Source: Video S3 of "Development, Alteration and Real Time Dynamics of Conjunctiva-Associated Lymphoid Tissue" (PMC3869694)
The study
The authors use BALB/c mice to study how CALT, the organized lymphoid follicles of the conjunctiva, develops, responds to topical antigen, takes up particles and behaves in living tissue.

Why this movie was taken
It is part of the live imaging of cells in CALT; it is the Video S1 series with tracking added. CALT in the nictitating membrane was induced by repeated topical antigen plus cholera toxin B; anaesthetised, ventilated mice were imaged 3 days after the last dose. Single-panel two-photon 2D time series; grey is tissue autofluorescence (excitation 710-730 nm), with no cell-type-specific label. The bright band at the top is epithelium, with a large follicle below it. Dark areas at the sides are vessels (presumed lymphatics); bright white dots there are topically applied fluorescent microspheres. Cells were marked by hand in Imaris: red dots are individual tracked cells, blue dots are bright, dendrite-shaped cells marked as a separate class. Thin lines appear to be software tracks, drawn from the first frame. Clock 0 to 6 min 24.8 s, 53 frames, about 7.4 s apart. Scale bar length not given.

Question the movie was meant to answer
How do the marked cells in the follicle behave over time, and do the two classes differ?

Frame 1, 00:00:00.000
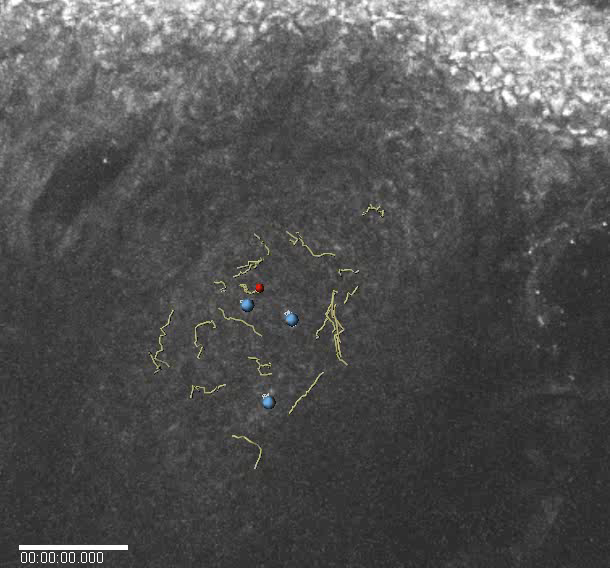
The nictitating membrane here holds an induced lymphoid follicle, built up after repeated antigen and cholera toxin B, lying beneath conjunctival epithelium that takes in material from the ocular surface. In such follicles, mostly B cells normally crawl through a stromal network; naive B cells scan follicular dendritic cells for antigen (PMC9627044), while lymphatics drain the tissue. The experiment asks whether the small roaming cells and the bright, dendrite-shaped cells move differently. In the companion movie of this follicle the authors label these same three dendrite-shaped cells follicular dendritic cells. Without lineage labels, that name and "lymphocyte" remain inferences from shape, place and behaviour.

The epithelial cells stand out individually because they autofluoresce strongly, probably from NAD(P)H at this excitation, whereas the follicle's packed cells are dim and hard to separate by eye. Microspheres dot the margin of one presumed lymphatic and one lies within the other, so topical particles had reached the tissue before filming; their route is not shown.

At time zero no movement can yet be seen. Three dendrite-shaped cells and one cell of the other class are marked within the follicle. The pre-drawn tracks predict a contrast: many are long, some nearly straight and others sharply turning, with no shared direction, whereas those beside the dendrite-shaped cells are tiny. The coming frames must test this.

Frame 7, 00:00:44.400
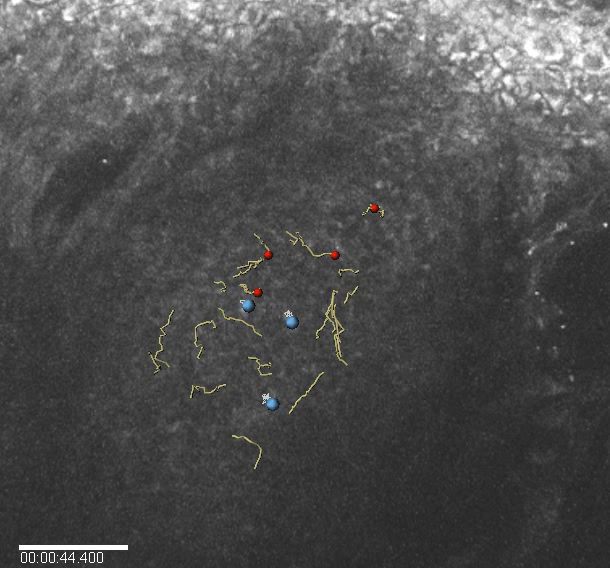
The follicle's cells have mostly held their places so far, so the predicted contrast between roaming cells and anchored dendrite-shaped cells has not yet appeared. The first tracked small cell, beside a dendrite-shaped cell, shifted by less than its marker's width. A second, nearer the epithelium and marked from about 15 s, edged slowly toward the follicle's centre. The three dendrite-shaped cells wobbled about as much, without travelling; at this scale, cell movement cannot be separated from tissue motion.

Two more small cells are newly marked at the ends of longer tracks. They may have crawled into the thin optical section, but the epithelial pattern kept changing from frame to frame throughout these 44 s, suggesting the tissue was shifting in depth, so their appearance alone is not evidence of migration.

Lymphocytes can pause spontaneously, as T cells do in vivo (PMC5747518), so a quiet 44 s would not rule out motility. These small cells could be pausing, perhaps in contact with neighbours, though no contact is resolved here.

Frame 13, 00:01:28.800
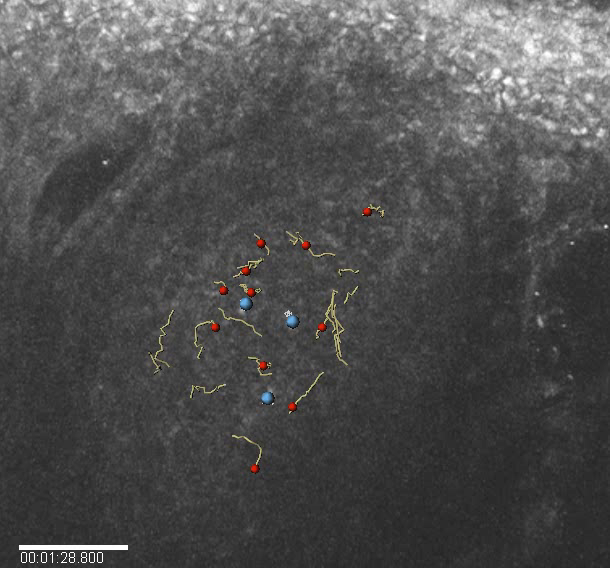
The small cells are now crawling, and the predicted contrast with the dendrite-shaped cells is starting to appear. One small cell in the upper follicle ran steadily across it by about three marker widths, while another nearby moved slowly toward the epithelium. A newly marked cell close to that second one edged the opposite way from the runner. Neighbours taking different directions while microspheres at the vessels barely shifted makes simple tissue drift an unlikely cause, so cell movement can now be told from tissue motion.

The dendrite-shaped cells stayed near their starting points, the lowest moving only about half its own width. The small cell beside one of them also moved little, which could mean contact or simply a pause.

This fits lymphocytes crawling by actin-driven shape change, probably along a stromal scaffold as in lymph-node follicles, though neither is visible here. Seven additional small cells are now marked. The epithelial pattern was much steadier from frame to frame than in the first 44 s, so a sudden depth shift is a poor explanation; the cells may have crawled into the section or simply become clear enough to mark by hand, and their appearance is still not evidence of recruitment.

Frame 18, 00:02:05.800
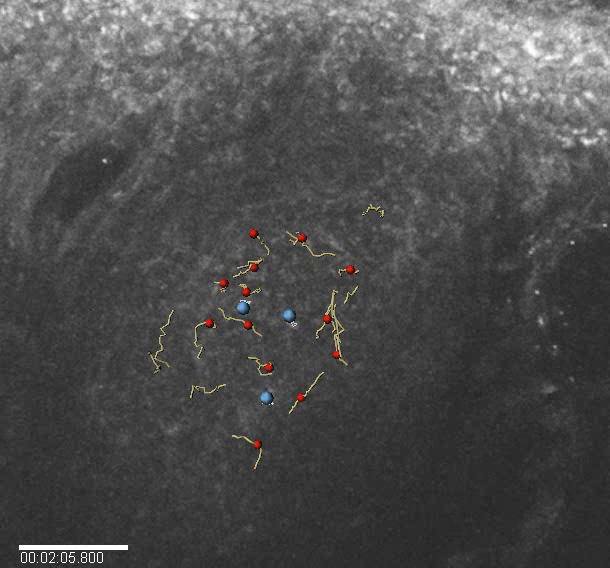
The small cells now split into runners and near-stationary cells, while the dendrite-shaped cells stay anchored. The deepest small cell crawled about three marker widths toward the epithelium in steady steps, following a bend in its track. The earlier runner in the upper follicle slowed to about one marker width. This switch fits the run-and-pause crawling of B cells in lymph nodes, though identity is still inferred.

The dendrite-shaped cells shifted by half their width or less and in different directions. Many small cells moved partly toward the epithelium, but the microspheres barely shifted, so drift cannot explain the larger runs.

A newly marked small cell roughly halved its distance to the upper dendrite-shaped cell. It may be approaching to sample antigen, but its track ahead leads past, and no contact is resolved. The small cell already beside that dendrite-shaped cell still barely moves.

The marker nearest the epithelium disappeared, and another vanished briefly and returned, probably because cells slipped out of the thin section or were hard to follow.

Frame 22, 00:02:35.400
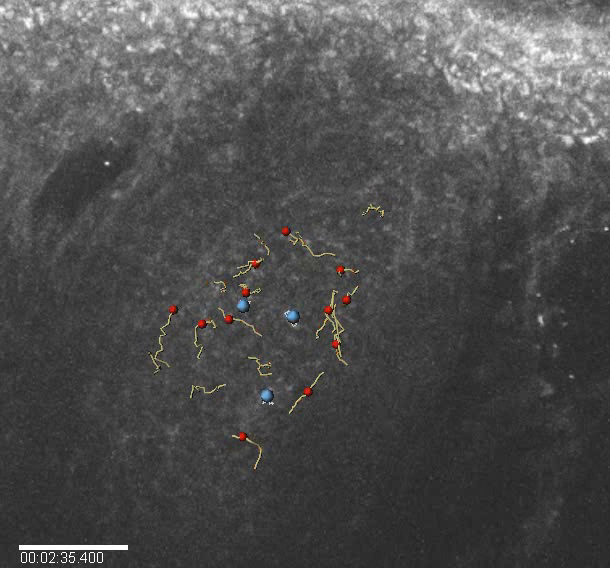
The small cells kept crawling while the dendrite-shaped cells stayed put, and the nearest candidate for an antigen-sampling visit went by without stopping. The small cell that had closed on the upper dendrite-shaped cell travelled about two marker widths beneath it and out the other side, pausing only at the end. A touch in passing is possible, but a lasting contact is now unlikely. The small cell beside the same dendrite-shaped cell barely moved, so the two behave differently in the same surroundings.

The deepest small cell turned from the epithelium and ran sideways before slowing. The upper runner edged on by less than one marker width and then lost its marker; the cell marked about one and a half widths beyond it at 2:35 starts a separate track, so it is treated as a different cell. Several cells headed toward the single-microsphere vessel, but another went the opposite way and the microspheres barely moved, so neither drift nor a shared cue is needed to explain this. Such turning fits lymphocytes exploring a scaffold.

Four markers were lost and three gained. The epithelial pattern changed at the last step, so cells crossing the thin section may explain much of this turnover.

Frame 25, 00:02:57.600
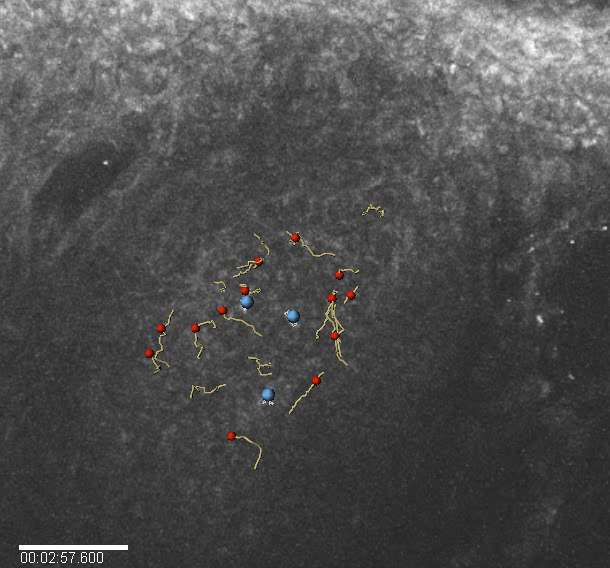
The follicle's small cells keep roaming independently. A small cell near the single-microsphere vessel crawled about two and a half marker widths away from the epithelium in steady steps, while three on the opposite side moved one to one and a half widths toward it. Opposite runs, with the vessel microspheres nearly still, again rule out drift. The newly marked cell at the top of the follicle moved about one width toward the follicle centre, roughly opposite to the runner that had just left that spot. Two cells heading opposite ways over adjoining ground argue against one steady chemokine gradient steering both, though no gradient is visible.

The small cell that passed beneath the upper dendrite-shaped cell resumed crawling away, which further weakens the case for a lasting contact. Its slower neighbour stayed beside that dendrite-shaped cell, which shifted by less than half its width; the other two barely moved. Long-lived anchoring suits the authors' reading of these as follicular dendritic cells, but does not by itself distinguish them from other resident antigen-presenting or stromal cells.

One additional cell was marked, which is not evidence of recruitment.

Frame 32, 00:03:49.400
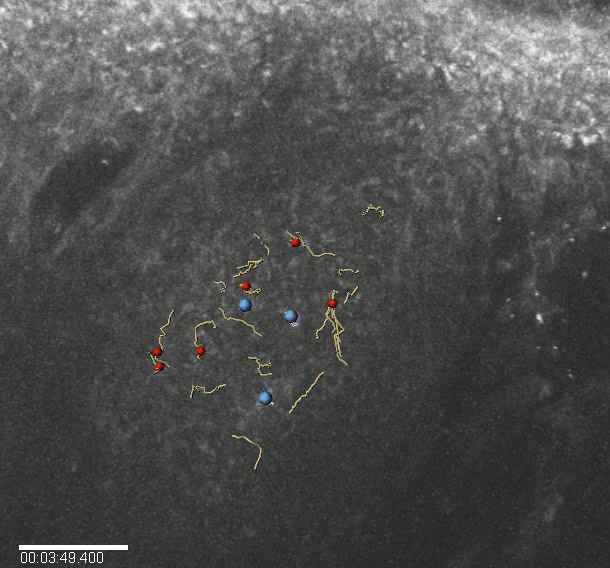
Most of the remaining small cells are still crawling, in opposite directions on the two sides of the follicle. Near the single-microsphere vessel, three moved about two to three marker widths away from the epithelium. One did so steadily, while another made most of its move early and then slowed. On the opposite side, a cell ran about three and a half widths toward the epithelium, entering ground another tracked cell had just occupied. Successive cells may be using the same stromal path, as in lymph-node follicles, but no scaffold is visible.

The three dendrite-shaped cells shifted by only about a quarter to a third of their width, so the mobility contrast holds. It is not absolute: the cell beside the upper one still lingered, and the small cell at the top of the follicle nearly stopped, moving about half a marker width in 52 s. Two small cells near the vessel drew closer together, without resolved contact.

Tracked small cells fell from 13 to six, with seven lost within about 30 s. Exit or arrest of seven cells at once is unlikely, but a tissue shift alone does not explain it either: after six had gone, the epithelial pattern briefly matched the one seen when most were still tracked. Cells slipping in depth and the limits of hand tracking probably both contribute.

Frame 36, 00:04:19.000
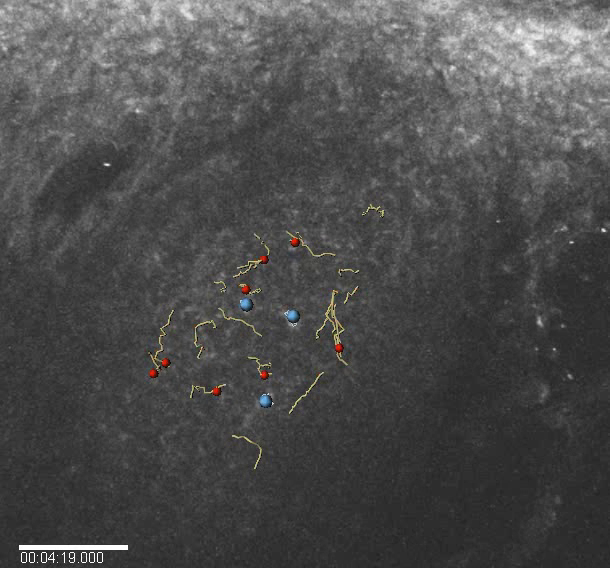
The small cells continue separate slow runs, and a third tracked cell has now followed the same course on the far side of the follicle from the single-microsphere vessel. The cell in front crept one to one and a half marker widths toward the epithelium before its marker disappeared. Another, first marked well behind it, advanced about one width, so this is a successor rather than a reversal. Repeated use strengthens the case for a shared stromal path, though none is visible.

Near the vessel, the close pair stayed together for about 20 s, then moved apart slightly, one turning toward the follicle centre. They probably met in passing; any contact is unresolved.

The dendrite-shaped cells shifted by only about a quarter of their width, and the small cell beside the upper one still lingered. A newly marked cell lies about two widths from the lowest, too far to infer contact.

Tracked small cells rose from six to eight, while an earlier epithelial pattern briefly returned, favouring tissue moving back and forth in depth, perhaps with ventilation, over cell exit or recruitment.

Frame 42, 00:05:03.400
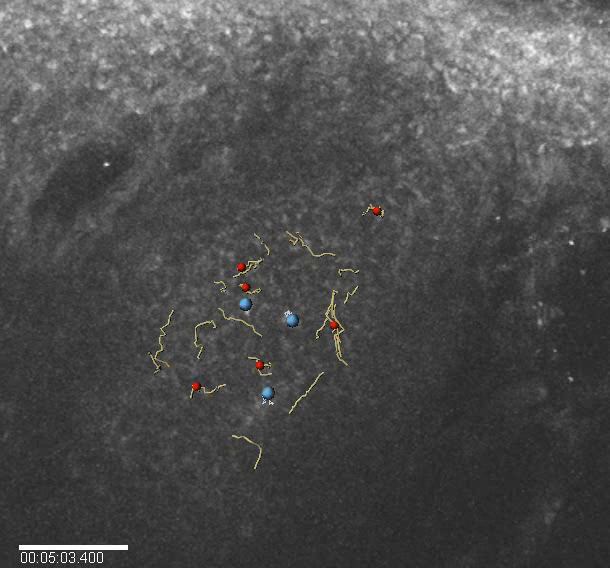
The follicle's small cells keep crawling, each on its own course, and a cell is again travelling toward the epithelium along the reused route. That cell, the successor on the far side, covered about two and a half marker widths, moderately strengthening the idea of a shared stromal path.

In the upper follicle, a small cell stayed almost still for the first 15 s or so, then ran about two and a half widths toward the single-microsphere vessel's side. It closely retraced, in reverse, ground crawled earlier by a tracked cell whose marker was lost near this starting point. Whether it is that cell turned back or another is unknown, but if both used one path, that path can be travelled both ways. A deeper cell followed a similar pattern, starting slowly before moving outward. These switches again fit lymphocytes that pause and then repolarise to crawl.

The lowest dendrite-shaped cell moved about two-thirds of its width toward the epithelium, more than before. The small cell above it shifted by a similar distance in nearly the same direction, so local tissue displacement may explain both, although the vessel microspheres stayed put. The upper dendrite-shaped cell and its lingering neighbour barely moved.

Three markers were lost and one was gained near the epithelium, which says little about traffic.

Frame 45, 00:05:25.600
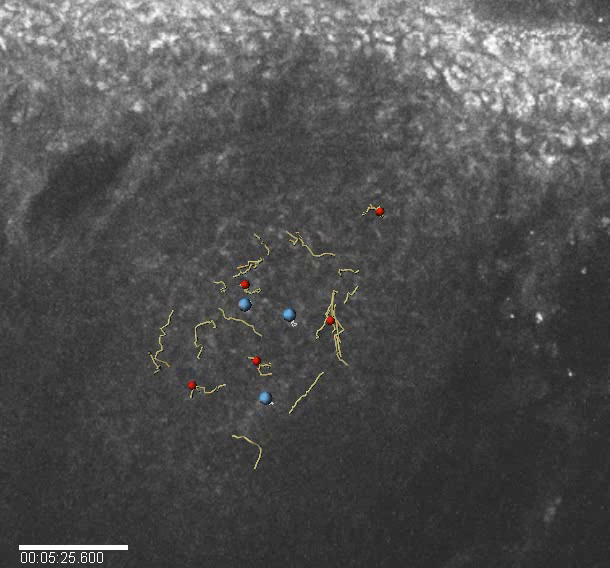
The small cells have slowed together, and over these 22 s they hardly differ from the dendrite-shaped cells. The cell on the reused route crept only about two-thirds of a marker width further toward the epithelium, after running two and a half before. The upper runner stalled and then lost its marker. The central dendrite-shaped cell jumped most of its width toward the upper one within a single step, then settled, so this looks like a wobble or marking error rather than crawling.

The lowest dendrite-shaped cell slipped back by almost half its width, reversing part of its earlier shift, while the small cell above it continued toward the epithelium. Their separation weakens the earlier idea that local tissue displacement moved both.

Individual pauses could explain the slowdown, but the epithelial cells sharpened and the lone vessel microsphere faded, returned and vanished, so depth shifts probably limit how well motion is followed. The cell beside the upper dendrite-shaped cell still lingers.

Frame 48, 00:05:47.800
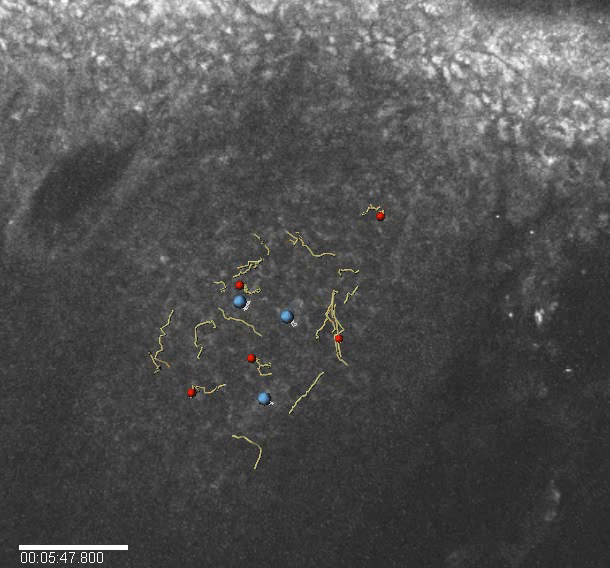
One small cell resumed crawling on the reused route, and a fourth tracked cell has now appeared there. The cell in front moved nearly one and a half marker widths toward the epithelium over about 15 s and then lost its marker. The new cell was marked about four widths behind it while both were visible, so this is another successor, not a reversal. It has barely advanced yet, but its position on the route modestly supports a shared stromal path.

The other small cells moved less than one width. The cell beside the upper dendrite-shaped cell shifted away from the follicle centre together with it, by just under half the larger cell's width. The shift was similar in size and direction, so the two may be attached or carried by the same local tissue movement; no contact is resolved. The other two dendrite-shaped cells ended almost where they began.

The epithelial pattern changed little from frame to frame, so the handover on the route does not look like the product of a large depth shift. A microsphere brightening near the far vessel needs only a small one and is not evidence of particle transport.

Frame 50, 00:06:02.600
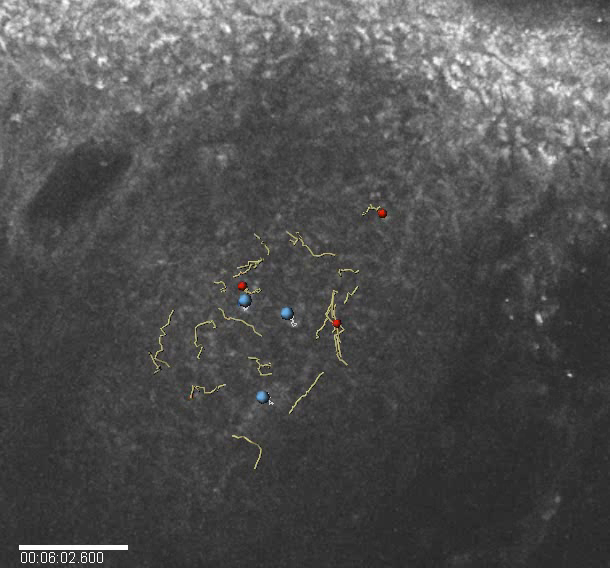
The fourth tracked cell on the reused route has now begun to run, so it does more than occupy the same ground as its predecessors. It crawled just over one and a half marker widths toward the epithelium at an even pace over 15 s, while the microspheres barely moved. A shared stromal path is therefore a better bet, though the scaffold remains unseen and a common local cue could also steer these cells.

The upper dendrite-shaped cell and its small neighbour slipped back together toward the follicle centre, by about a third of a marker width each. This reversal of their earlier joint shift favours local tissue wobble over crawling, and it leaves open whether they are attached. The other two dendrite-shaped cells shifted by about a quarter of their width, so the mobility contrast now rests mainly on one runner.

Two small cells each moved about half a width before their markers disappeared at the last step. The epithelial pattern, steady until then, changed at that same step, so a shift in depth could have hidden them.

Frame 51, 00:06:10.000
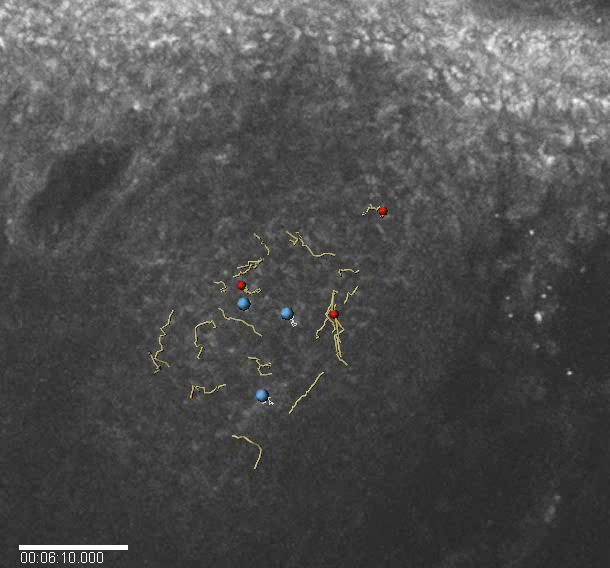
The small cell on the reused route is still running, and it is now the only tracked cell that is clearly crawling. It moved just over one marker width toward the epithelium in this single 7 s step, slightly faster than its previous average, and veered a little toward the follicle centre. The main vessel microspheres held their positions, so sideways drift does not explain the run. Sustained polarity fits an actively crawling lymphocyte, probably guided by stroma that is not visible.

The other two small cells moved a quarter of a marker width or less. The upper dendrite-shaped cell shifted by about a quarter of its width away from the epithelium while its small neighbour stayed put, slightly weakening the idea that they are attached, though a shift this small is close to the wobble. The other two dendrite-shaped cells barely moved.

A microsphere brightened near the far vessel as the epithelial pattern and opposite vessel outline changed, so a depth shift is likelier than particle transport.

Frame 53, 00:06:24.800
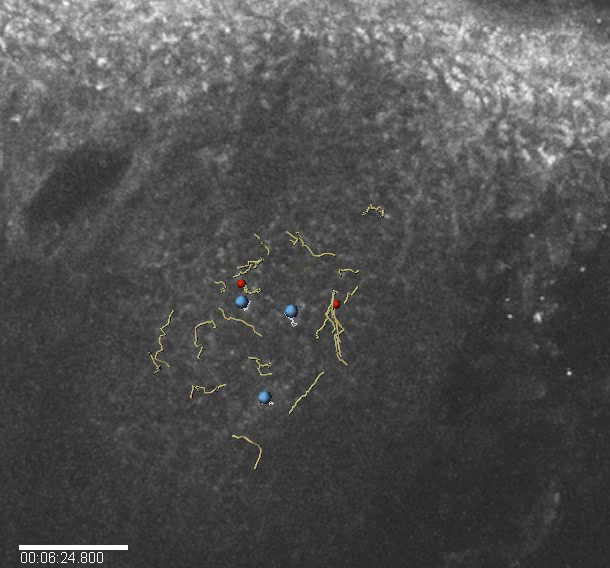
The small cell on the reused route is still crawling toward the epithelium, but at about half its recent pace: just over one marker width in 15 s, the distance it had covered in the previous 7 s. It also bent away from the follicle centre, undoing its earlier veer, so that veer was probably a brief wobble in steering. The main vessel microspheres stayed put.

The dendrite-shaped cells shifted by about a third of their width or less. The upper one and its small neighbour nudged together toward the epithelium, which does not show whether they are attached. The small cell nearest the epithelium held still, then lost its marker. The epithelial pattern at that point closely matches the one at 6:03, when this cell was still tracked, so a tissue shift alone is a weak explanation; the cell may have moved in depth or become too faint to follow.

Over 6.4 min the two classes do differ: many small cells run, pause and turn independently, while the dendrite-shaped cells stay anchored. This fits lymphocytes moving among resident stromal or antigen-presenting cells, consistent with the authors' labelling of the three as follicular dendritic cells, but identities, scaffold and lasting contacts remain unproven, and hand-picked, often short tracks in one thin section limit the comparison.

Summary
The induced follicle behaves as a crowd of roaming small cells around three anchored, dendrite-shaped ones, which the authors label follicular dendritic cells in the companion movie. In lymph-node follicles, naive B cells roam along such cells to scan them for antigen (PMC9627044); here that function is inferred. For the first 44 s the few marked cells hardly travelled. By 1:29 one was running across the upper follicle, and by 2:06 others ran, slowed or lingered. Between 2:06 and 2:35 one passed beneath the upper dendrite-shaped cell without stopping. From 2:58 to 3:49 cells crawled in opposite directions on the two sides of the follicle while vessel microspheres barely moved, so sideways drift cannot explain the runs. Successive cells used one route on the side away from the single-microsphere vessel, the last running toward the epithelium from 5:48 to 6:25. The dendrite-shaped cells only wobbled. Markers coming and going reflect depth shifts and hand tracking as well as cell movement, so they do not measure traffic.

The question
The movie answers partly. The two classes differ mainly in persistence. Over a single 7 s step their movements overlap, but over about 1 min small cells were displaced by a median of 1.6 small-marker widths, against about 0.4 for the dendrite-shaped cells, whose displacement hardly grows with time. The contrast is clearest from 1:29 to 5:03; comparing 0:00, 2:06, 4:19 and 6:25 shows the anchoring. It is not absolute: one small cell lingered beside the upper dendrite-shaped cell throughout, another parked at the top of the follicle for over a minute, and most cells slowed at 5:03–5:26. Three anchored cells, hand-picked and often short tracks, one thin section and depth shifts limit the comparison. Without labels, lymphocyte and follicular-dendritic-cell identities remain inferences; lasting contact and antigen exchange are unresolved.

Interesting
1. At least four tracked cells used overlapping ground on one side of the follicle, all moving toward the epithelium, while in the upper follicle one stretch was crawled first one way and later in reverse. They may share stromal paths or follow local cues; the two-way use, if it is one path, argues against a purely one-way cue there. Confidence is moderate for reuse, low for cause. Test by imaging labelled B cells with a stromal reporter in 3D, then blocking CXCR5 or CCR7.

2. One small cell stayed beside the upper dendrite-shaped cell for 6.4 min, yet ended about two of its marker widths from its start, still adjacent. It may be scanning that cell's surface or simply be slow. Confidence is high for proximity, low for contact. Test with lineage reporters, labelled antigen and calcium imaging.

3. Several microspheres held their positions at the far vessel's margin, and the lone one in the other vessel stayed for about 5 min. After about 5:03 the lone one faded and a partly different set appeared at the far vessel as the epithelial pattern changed, so the section had probably shifted in depth. The particles may be trapped on the wall or inside phagocytes, or lymph may flow slowly. Confidence is moderate for retention, low for cause. Test with LYVE-1 and macrophage labels plus a flowing dextran tracer.

